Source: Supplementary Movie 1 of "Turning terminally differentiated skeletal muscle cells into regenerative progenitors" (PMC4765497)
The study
The authors study skeletal muscle cells of newt and mouse, using cell-tracing methods to follow what becomes of differentiated muscle cells and any cells derived from them after drug treatments.

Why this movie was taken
It illustrates the genetic tracer used in the mouse C2C12 muscle cell line. Two C2C12 lines are mixed in one culture and put in differentiation medium (DMEM, 2% horse serum). One line carries a floxed reporter under the ubiquitous CAG promoter: it makes mCherry (red) until Cre removes the mCherry-stop cassette, after which it makes nuclear H2B-YFP (green). The other carries Cre under the muscle creatine kinase (MCK) promoter, which is active in differentiated muscle cells; no fluorescent marker is described for this line. Single panel, live wide-field time-lapse, red and green merged. The methods give a 10x objective and one image per hour; 117 frames. No clock or scale bar is visible in the first and last frames, and the start relative to the medium change is not stated. No drug treatment is mentioned for this movie.

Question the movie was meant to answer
How do the cells and the red and green signals change over time in the mixed culture, and in which cells does each colour appear?

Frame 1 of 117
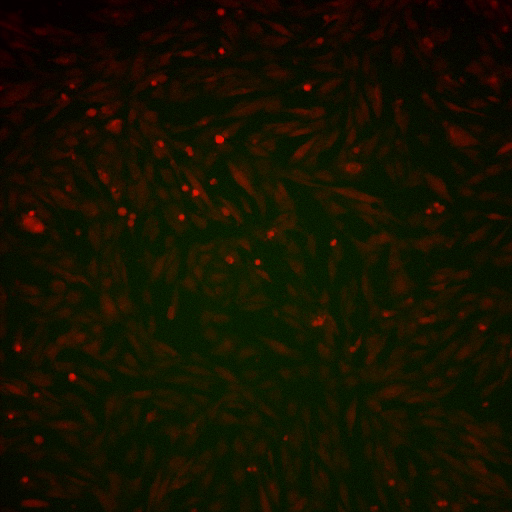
The culture is a near-confluent sheet of mouse myoblasts, still mostly single cells, with no sign yet of the switched reporter. When serum is lowered, C2C12 myoblasts are known to leave the cell cycle, turn on muscle genes such as MCK, align and fuse into multinucleated myotubes. The tracer splits its two parts between cell lines: one makes Cre only once MCK is active, the other holds the floxed cassette. Neither should make H2B-YFP alone. A differentiated Cre cell must fuse with a reporter cell, so that Cre made in the shared cytoplasm can enter a reporter nucleus and cut out the mCherry-stop cassette. YFP nuclei would therefore report fusion as well as differentiation, and mCherry already made should linger after the switch.

Here mCherry fills short spindle-shaped and polygonal cells, at levels that vary from cell to cell, and neighbours already lie parallel in local patches. No long myotubes are evident. The small, intense round cells are probably mitotic, loosely attached or dying; one frame cannot separate these. No nucleus stands out in YFP, and the diffuse haze in that channel is background. Unlabelled Cre-line cells probably occupy some of the dark gaps, but cannot be told from bare dish.

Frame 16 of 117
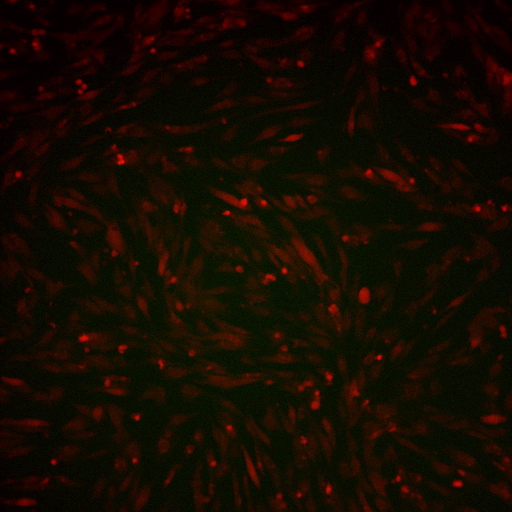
Over these roughly 15 hours the myoblasts are still mobile and rearranging, and they appear to be organising for fusion, but the tracer has not switched. Many mCherry cells are longer and lie in streams with their neighbours, especially through the centre of the sheet, a side-by-side packing that in C2C12 cultures precedes fusion. A few elongated profiles could be early myotubes or just closely apposed cells; without a nuclear or membrane marker, I can't tell.

No YFP nucleus has appeared. That fits a delay while MCK turns on, Cre accumulates, cells of the two lines fuse and H2B-YFP is made, but it doesn't show which step is limiting.

mCherry is somewhat brighter in many cells, perhaps because slower division dilutes it less, though focus or illumination could contribute. Small, intense round bodies become more numerous late in the interval, often in clusters. Some are probably dying cells, since serum withdrawal is known to kill a fraction of C2C12 myoblasts, but mitotic cells may be among them.

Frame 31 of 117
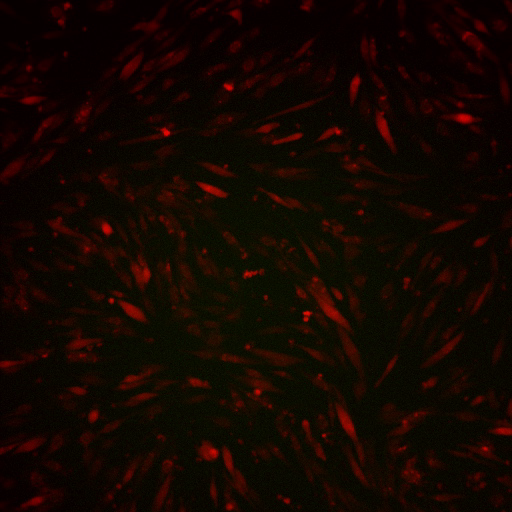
The culture is sorting into cells that look like differentiating myocytes and cells that stay dim or are lost, but the tracer still hasn't switched. A subset of reporter cells has become smooth, sharply tapered spindles with much stronger mCherry than their neighbours. They are probably postmitotic cells that keep their mCherry instead of diluting it by division, or have higher CAG activity; thickening as a cell contracts would also brighten it.

Small round bodies keep accumulating to a peak near frame 19, about twice their number at the start, then fall gradually to roughly 40% of that peak by frame 31. The area covered by mCherry cells shrinks by about a quarter over the same interval. This fits a wave of death and detachment, since some C2C12 cells are known to become apoptotic within the first day of differentiation [PMC7206035], although fewer mitoses could contribute. Some dim cells now contain mCherry puncta, perhaps lysosomal protein or engulfed debris.

The longest, broadest profiles, right of centre, are candidate early myotubes, but fusion isn't proven. With no YFP nucleus, there is no evidence yet of Cre reaching a reporter nucleus; fusion between reporter cells alone would remain YFP-negative.

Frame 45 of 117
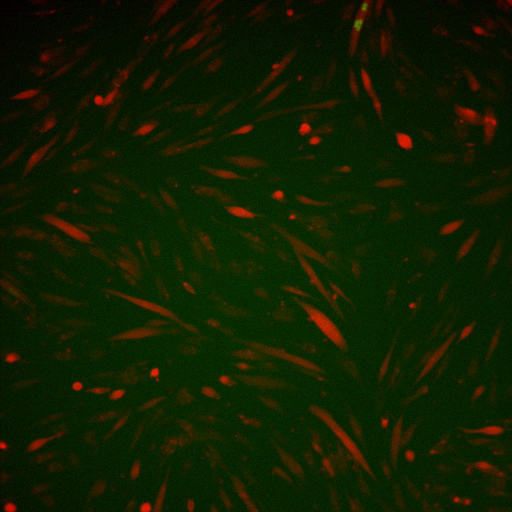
The tracer has switched in one cell, the first evidence that Cre has reached a reporter nucleus, but the switch happened out of view. A broad mCherry-filled cell reaches in from the upper edge around frames 33-34, already carrying a cluster of at least three weak H2B-YFP nuclei. It draws them back out of the field during frames 38-41, and what is probably the same cell returns from frame 42, longer, with four or five nuclei about twice as strong by frame 44. Several labelled nuclei in one body are expected of a young myotube. Given the split design, an MCK-active Cre cell probably fused with a reporter cell, although the fusion itself wasn't seen. Persisting mCherry fits protein made before excision, or unrecombined nuclei in the same cytoplasm. Since H2B-YFP can enter neighbouring nuclei, each labelled nucleus needn't have recombined.

Elsewhere, reporter cells become longer and smoother but stay YFP-negative: they may be unfused, fused only with each other, or too recently fused. The field-wide rise at frame 45 is an imaging change, not reporter activation, though it may make weak YFP easier to see. Compact bright cells recover only slightly around frames 38-40 and are no commoner at frame 45 than at frame 31, so the main wave of rounding has passed.

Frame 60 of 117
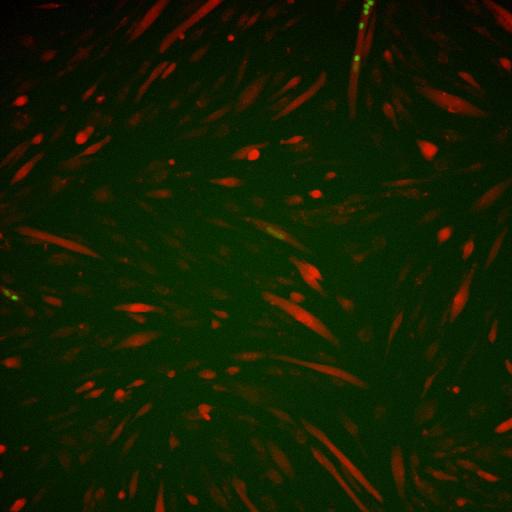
The tracer is now switching in separate cells, and each clear example holds more than one H2B-YFP nucleus inside an mCherry-filled body, as expected if the switch requires fusion. A cell at the left edge shows weak signal by about frames 45-47 and two distinct nuclei by frame 48; the brighter imaging from frame 45 may have exposed it rather than marked its onset. A central spindle, YFP-negative at frame 50, gains diffuse signal around frame 53 that resolves into three nuclei by frame 57. Its mCherry beforehand was ordinary for an elongated cell, so there is no sign of dilution by an unlabelled Cre partner. A much brighter reporter cell touches it around frames 49-50 and parts again unmixed, so contact alone isn't fusion.

The first myotube holds about six nuclei by frame 50, which line up, cluster and spread apart, so they move within shared cytoplasm; in other myotubes, microtubule motors do this. From about frame 56 a far dimmer nucleus appears ahead of the bright ones and slowly brightens, as expected of a resident or newly fused nucleus importing H2B-YFP. Its visible body also lengthens.

Many of the brightest, longest mCherry cells remain YFP-negative, so elongation alone doesn't predict switching.

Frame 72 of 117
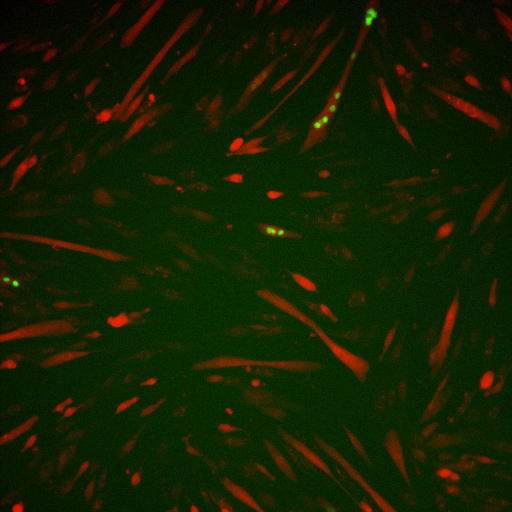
H2B-YFP is building up in myotubes that have already switched, and the oldest one is still gaining labelled nuclei. The central myotube keeps the three nuclei it has shown since about frame 57; they brighten and become distinct while their number stays the same. This fits continued reporter synthesis and import after excision better than repeated fusion.

The first myotube now holds about nine YFP nuclei, some near its leading end and others clustered at the upper edge. A thin mCherry spindle beside its shaft shortens against it between about frames 60 and 65, a possible fusion, and further dim nuclei appear from frame 65. These are much dimmer than their neighbours, as expected if they are still importing H2B-YFP, though some nuclei may have come from outside the field. Its end advances and broadens into a foot, probably by cytoskeletal protrusion.

YFP-negative cells also seem to be joining. Below centre, a small spindle and a larger one become one continuous profile by about frame 61. A thin cell attaches to the foot of a neighbouring myotube around frame 68, making a brief fork, and its arm is absorbed by frame 71 as the foot thickens. These may be fusions between reporter cells, but close apposition isn't excluded.

An upper-centre spindle has switched: faint YFP appears from about frame 68 and resolves into at least two nuclei by frames 70-72.

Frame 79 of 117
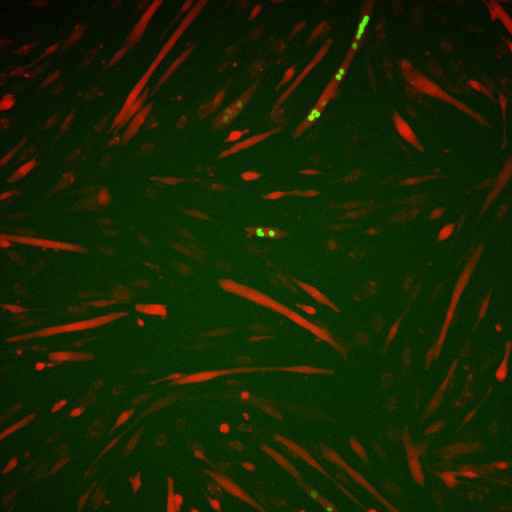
Another myotube has switched the tracer, and others are gaining nuclei. The long, strongly mCherry-positive myotube at the left edge shows faint YFP from about frame 73, resolving into several nuclei by frame 77. The upper-centre spindle now has three, brightening roughly in parallel from frame 75 inside its moderately bright mCherry body. This fits H2B-YFP made in shared cytoplasm and imported by several nuclei, whether or not each one recombined. At the lower edge, a dim YFP-positive myotube enters the field already switched and touches a brighter reporter spindle end to end by frame 79, with a sharp mCherry gap still between them. The two-nucleus cell at the left edge leaves the field, so its lost signal isn't reporter shutdown.

In the oldest myotube, the broad foot draws into a taper while the nuclei regroup: the upper cluster spreads into a file and others pair up. About eleven are now visible. One dim mid-shaft nucleus roughly doubles in YFP between frames 72 and 79, and another appears behind the leading cluster at frame 75 and brightens steadily, as expected for newly added nuclei importing H2B-YFP. The central myotube keeps its three, which shuffle within hours, probably by motor-driven transport.

Large YFP-negative myotubes lengthen and smooth, probably by cytoskeletal remodelling. Two small central cells stay linked by a thin bridge, suggesting contact but not proving fusion.

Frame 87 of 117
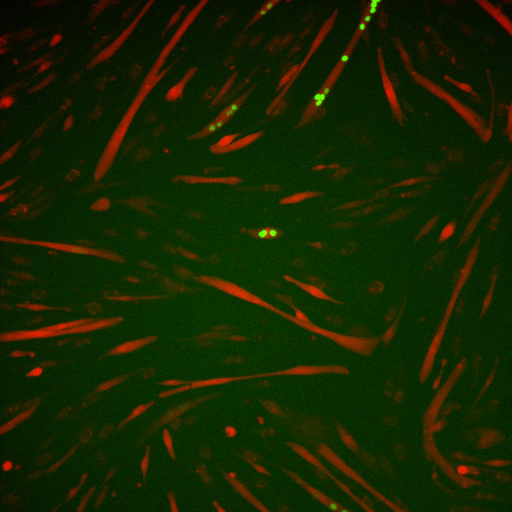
A switched myotube has now probably fused with a reporter cell in view. At the lower edge, the mCherry gap between the dim YFP-positive myotube and the brighter reporter spindle fills from frame 80, and their mCherry levels even out by about frames 82-83. Two faint YFP nuclei then emerge in the former reporter part from frame 84, about five hours after contact, and brighten by frame 87. This fits a fusion pore letting cytoplasm mix and the reporter's nuclei importing H2B-YFP or Cre; the order can't show whether they recombined.

Reporter cells also mix with each other. Left of centre, a dim spindle and a bright oval cell meet end to end around frames 80-82, become continuous by frame 83 and are even by frame 87. No YFP follows, as expected if both carry only the reporter. The thinly bridged pair has become one short spindle. At lower right, several mCherry profiles join into a long, curved myotube.

A faint mCherry spindle at lower left begins to show weak YFP spots from about frames 83-84. The upper-centre myotube narrows as its YFP nuclei rise to about five, the extra ones starting dim and brightening, which favours import. In the oldest myotube, a mid-shaft pair separates and the leading cluster shifts back from the tip, consistent with motor-driven transport. Another YFP-positive myotube appears at the upper edge, probably entering the field already switched.

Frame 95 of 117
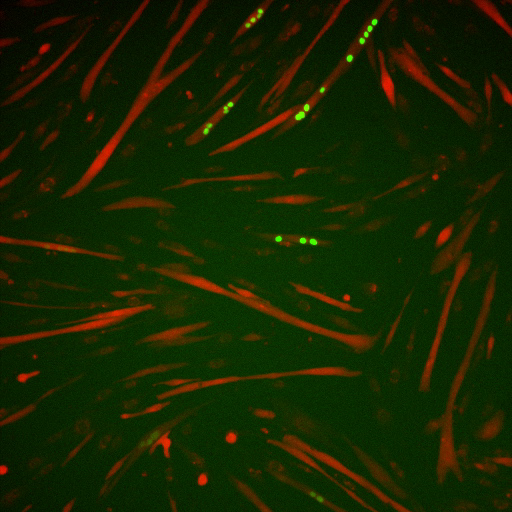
Fusion and tracer switching continue. At the left, a bright, rounded mCherry cell meets a dim, spread one around frame 88; they stay unequal for about six hours, through frame 94, then form a smooth spindle of intermediate brightness by frame 95. Once a fusion pore opens, their cytoplasm evidently mixes within about an hour. Above, an oval and a crescent-shaped cell that had lain together for many hours become one spindle around frames 89-90. It then lengthens until it touches the oldest YFP-positive myotube, but the sharp mCherry difference between them persists, so contact has not yet produced visible mixing.

The lower-left spindle's weak YFP strengthens and resolves into about three nuclei by frames 91-93. Its mCherry was unusually weak before switching, which fits dilution by an unlabelled Cre partner without proving it, since weak expression would look the same. In the long left-edge myotube, YFP brightens and separates into three or four nuclei by frame 95; its strong mCherry shows that dimness beforehand isn't required. The two nuclei that lit up after the lower-edge join keep brightening.

The central myotube roughly doubles in length while its three nuclei spread into a file, so elongation and nuclear spacing proceed together without added labelled nuclei.

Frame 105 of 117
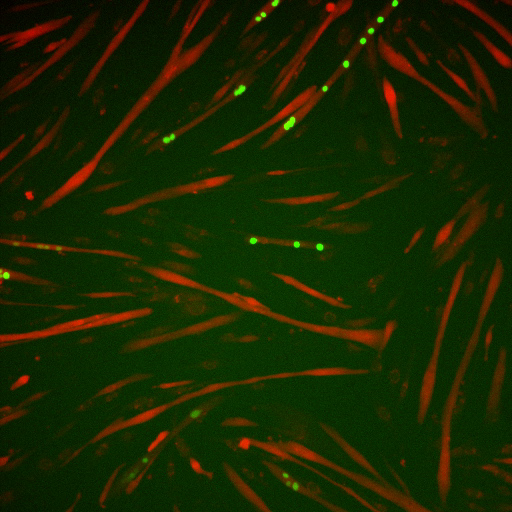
Fusion keeps lengthening the myotubes, and labelled nuclei are spreading out inside them. Left of centre, a thin spindle bends onto the newly mixed spindle around frames 97-98; they become continuous, and by frame 105 form one long, fairly even spindle without YFP. A thin neighbour presses against the foot of the large central mCherry myotube from about frames 101-102, but a visible boundary remains, so this is contact rather than shown fusion.

In the left-edge myotube, the YFP nuclei brighten further and spread along the shaft by frame 105. At the lower edge, a third nucleus brightens beside the first two, continuing the slow import seen since that myotube joined a reporter cell.

The upper-centre myotube stretches and thins as its nuclei part into groups toward each end. The central one's three become more evenly spaced only after about frame 103, and the lower-left cell's cluster also splits. This fits motor-driven spacing along microtubules, though elongation contributes. The oldest myotube and its brighter neighbour remain unequal in mCherry, so prolonged contact hasn't led to visible mixing. A bright YFP cell at the left edge entered already switched around frame 103, perhaps the one that left earlier.

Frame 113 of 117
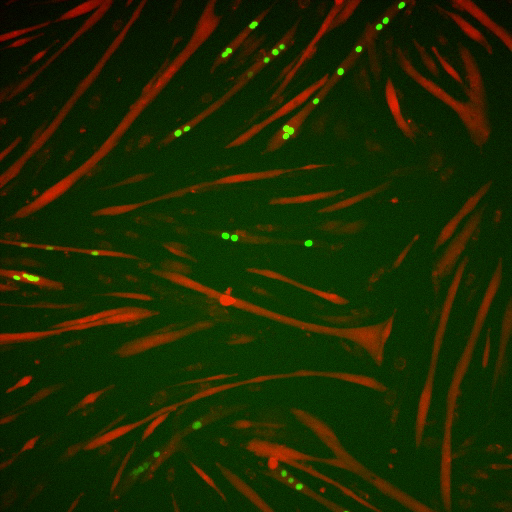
Reporter cells are still joining end to end, probably by fusion, and none of the joins between YFP-negative cells has turned YFP-positive. Two spindles at upper left become one long myotube, and two upper-right cells meet to form a V. The spindle above the central myotube touches a thin cell beyond its tip, but this may be contact only.

A join with a switched myotube looks different. An mCherry spindle lying along the upper-centre myotube blends into its shaft between about frames 105 and 111, and a dim YFP nucleus appears there around frames 111-112. This repeats the lower-edge sequence, in which added nuclei lit up after joining, and probably reflects import of H2B-YFP from the shared cytoplasm. The same myotube's far cluster separates into three nuclei.

In the central YFP myotube, the middle nucleus leaves one partner around frame 108 and pairs with the other by frame 110. The even spacing was therefore transient, and such reversals fit motor-driven movement better than passive stretching.

A small cell on the large YFP-negative myotube rounds by frames 106-107 and later develops protrusions. Some seven hours without dividing suggests death rather than mitosis, while the myotube beneath stays intact. Another compact mCherry cell at lower left re-elongates, so not every compact cell is dying.

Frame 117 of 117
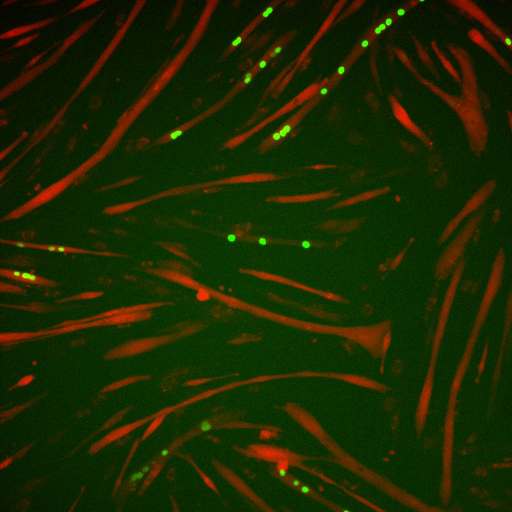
Switched myotubes are still meeting reporter cells, and late-labelled nuclei keep brightening. At lower left, an mCherry spindle reaches the YFP-positive myotube by frame 117. It had touched the same place around frames 109-111 and drawn back, and the mCherry levels still differ, so this is contact or overlap, not yet evidence of fusion. The broad, irregular YFP signal at that end was there before and may be two nuclei together.

In the upper-centre myotube, the dim nucleus travels along the shaft to the far cluster by about frame 115 while it brightens, as expected of a nucleus carried through shared cytoplasm and importing H2B-YFP.

The central myotube's middle nucleus leaves its partner again and sits between the other two, supporting active shuttling. The oldest myotube's leading cluster also lines up. A YFP nucleus at the upper-right edge probably moved into view. The thin cell at the large myotube's foot still shows a boundary with it.

The rounded cell on the large myotube sheds fragments by frame 114, strengthening the case for death, although it still shifts along the intact myotube.

By the end, clear YFP remains mainly in elongated, multinucleated cells, as fusion-dependent Cre delivery predicts, while most mCherry myotubes lack it, probably for want of a Cre partner.

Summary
Low serum pushes C2C12 myoblasts to differentiate and fuse. The tracer splits MCK-Cre and the floxed reporter between two lines, so H2B-YFP should require a differentiated Cre cell to share cytoplasm with a reporter cell. At frame 1, mCherry fills mostly short, single reporter cells. Over the first 30 hours they align and sort into bright, tapered spindles and dimmer cells, while round bodies, some probably dying, peak near 18 hours and then decline. YFP is first clear at about 33 hours, in a multinucleated cell that enters the field already switched. Others become positive from about 45 hours (left edge), 52 hours (central), 67 hours (upper-centre), 72 hours (long left-edge myotube) and 82-83 hours (lower-left), each with several labelled nuclei. Myotubes lengthen, and reporter cells join and even out their mCherry, probably by fusion. At 78-83 hours a switched myotube joins a reporter spindle, whose nuclei then gain YFP. By 116 hours, long myotubes dominate; YFP nuclei spread and move within a minority, which still contain mCherry. Times count from the first frame, since the medium change isn't dated.

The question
The movie answers this partly. It clearly shows short mCherry cells giving way to long myotubes (frames 1, 45, 117), with YFP appearing later. mCherry fills reporter cells and myotubes throughout; YFP marks nuclei mainly in elongated, multinucleated, mCherry-containing cells (frames 45, 79, 95, 117). YFP therefore adds to mCherry rather than visibly replacing it, probably because mCherry protein persists or some nuclei remain unrecombined. The pattern fits fusion-dependent Cre delivery, and the lower-edge join (frames 79-88) shows a switched myotube passing the label to a reporter cell. But the Cre line is invisible, no first fusion between a Cre cell and a reporter cell can be recognised, and this movie has no reporter-only control. Imaging changes at frame 45, so weak YFP before then could have been missed.

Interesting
1. Most large mCherry myotubes stay YFP-negative. Cre cells may be scarce, fuse less readily with reporter cells, or express too little Cre. The pattern is clear, the cause unknown. Labelling the Cre line, varying the mixing ratio and staining for Cre would separate these.

2. Nuclei added to a switched myotube light up late and gradually: about five hours after contact at the lower edge, and over about ten hours for dim nuclei in the oldest myotube. Import of H2B-YFP from shared cytoplasm is likely, but fresh recombination by shared Cre would look similar. Fusing switched myotubes to cells that lack the floxed cassette would test this. Either way, labelled nuclei can't simply be counted as recombined. mCherry level gives little warning of switching: the lower-left cell was dim beforehand, but the central, upper-centre and left-edge ones were not.

3. The central myotube's three YFP nuclei spread, pair and exchange partners, with reversals between about 107 and 116 hours. Active transport along microtubules is likely, since kinesin-1 sits on the nuclear envelope of C2C12 myotubes and opposing motors can account for such movements in simulations [PMC5640514], though shape change contributes. Faster imaging with low-dose nocodazole, or kinesin-1 or dynein knockdown after fusion, would test it.

